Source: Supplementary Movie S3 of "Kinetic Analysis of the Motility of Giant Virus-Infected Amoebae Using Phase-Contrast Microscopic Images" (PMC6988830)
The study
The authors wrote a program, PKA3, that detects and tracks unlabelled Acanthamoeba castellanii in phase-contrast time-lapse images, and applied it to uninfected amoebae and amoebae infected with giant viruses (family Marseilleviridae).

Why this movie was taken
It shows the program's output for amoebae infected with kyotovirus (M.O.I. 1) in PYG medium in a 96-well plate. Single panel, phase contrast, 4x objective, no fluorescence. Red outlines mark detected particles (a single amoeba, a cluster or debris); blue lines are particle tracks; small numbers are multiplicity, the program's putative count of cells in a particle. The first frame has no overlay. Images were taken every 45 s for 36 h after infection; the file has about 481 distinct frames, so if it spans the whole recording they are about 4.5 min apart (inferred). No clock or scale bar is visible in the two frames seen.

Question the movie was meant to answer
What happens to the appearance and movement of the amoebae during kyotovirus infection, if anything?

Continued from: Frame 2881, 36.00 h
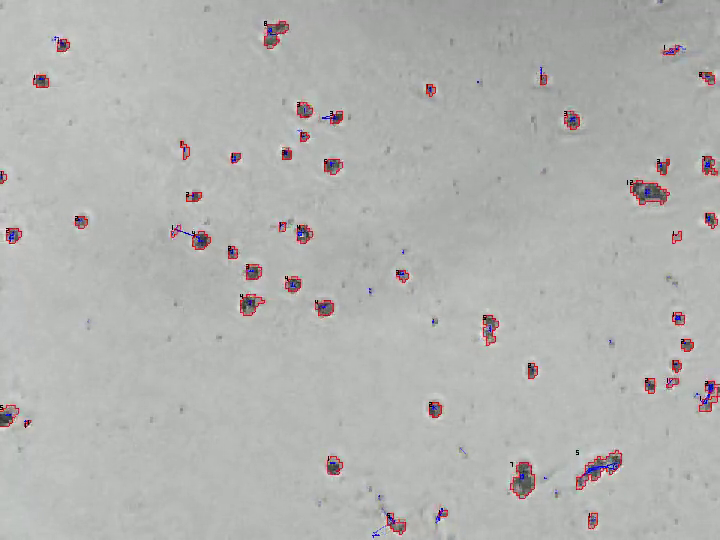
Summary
*Acanthamoeba* trophozoites crawl by pushing out actin-rich protrusions at a dominant front while myosin contracts the rear. In other work, Marseilleviridae enter by uptake and replicate in cytoplasmic factories; neither step can be resolved here. The population begins at about twenty particles, some round and perhaps still unsettled, and reaches about forty by 4.5 h, probably through settling, immigration and some division. The amoebae crawl as vigorously as uninfected ones until about 6.3 h. Most then round up and slow at 6.7–7.5 h, when track length per cell falls to about a third. They rebound by 9–10 h into smooth, straight, far-reaching paths. From about 10 h movement declines almost continuously: tracks are a third shorter by 12.4 h, parked cells coexist with movers from about 17 h and outlines round up from about 20 h. By 34–36 h tracks are less than a tenth of their 4 h length per cell, and most cells are compact and in place. They still change shape, so protrusion outlasts stable polarity. Particle numbers stay near fifty after the early rise, without a visible wave of lysis.

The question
This movie answers it mostly, once set beside the paper's uninfected movie. Amoebae exposed to kyotovirus shift from irregular crawlers with jagged paths (4.50 h), through a brief rounding (7.2 h) and a burst of straight movement (9.25 h), to a mixture of parked and moving cells (21.15 h) and finally compact, near-stationary cells (36.00 h). Uninfected amoebae in the same medium show no dip, keep crawling for 36 h and roughly double the area they cover, so ageing medium or starvation is an unlikely cause. Rounding, slowing and halted increase in number agree with other kyotovirus recordings (PMC8552732). Contacts last longer late on, but most cells remain separate, in contrast to the large clumps in the hokutovirus movie. Infected cells are unmarked and there is one well of each kind, so the movie cannot say which cells are infected, whether encystment contributes, or whether scattered lysis is offset by immigration.

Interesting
First, the population rounded at about 7 h and then moved fast and straight at 9–10 h before its long decline. The reversal is clear and absent from the uninfected well; a viral cause is likely but unproven. Infection may first tip the cortex toward contraction, then lock in one front, or secreted signals may synchronise cells. Replicate wells, inactivated virus, conditioned-medium transfer and actin and myosin reporters would separate these.

Second, a very large body near the lower edge crawled, tapered and left neighbours behind, yet later one lobe swung around the other; a lower-right cell also pinched into two lobes at 25.9 h and then became one again. Failed cytokinesis could make multinucleate amoebae, or a large cell may carry another. Confidence is low; nuclear and membrane dyes would decide.

Third, arrested cells in the centre stayed spaced apart, whereas an upper-right cluster persisted for over six hours. Because kyotovirus does not bunch amoebae in other work (PMC6543897), this is probably neighbours arrested together rather than induced adhesion. The pattern is moderately certain, the cause a guess. A viral reporter, cyst-wall staining and gentle shear of clusters would test it.

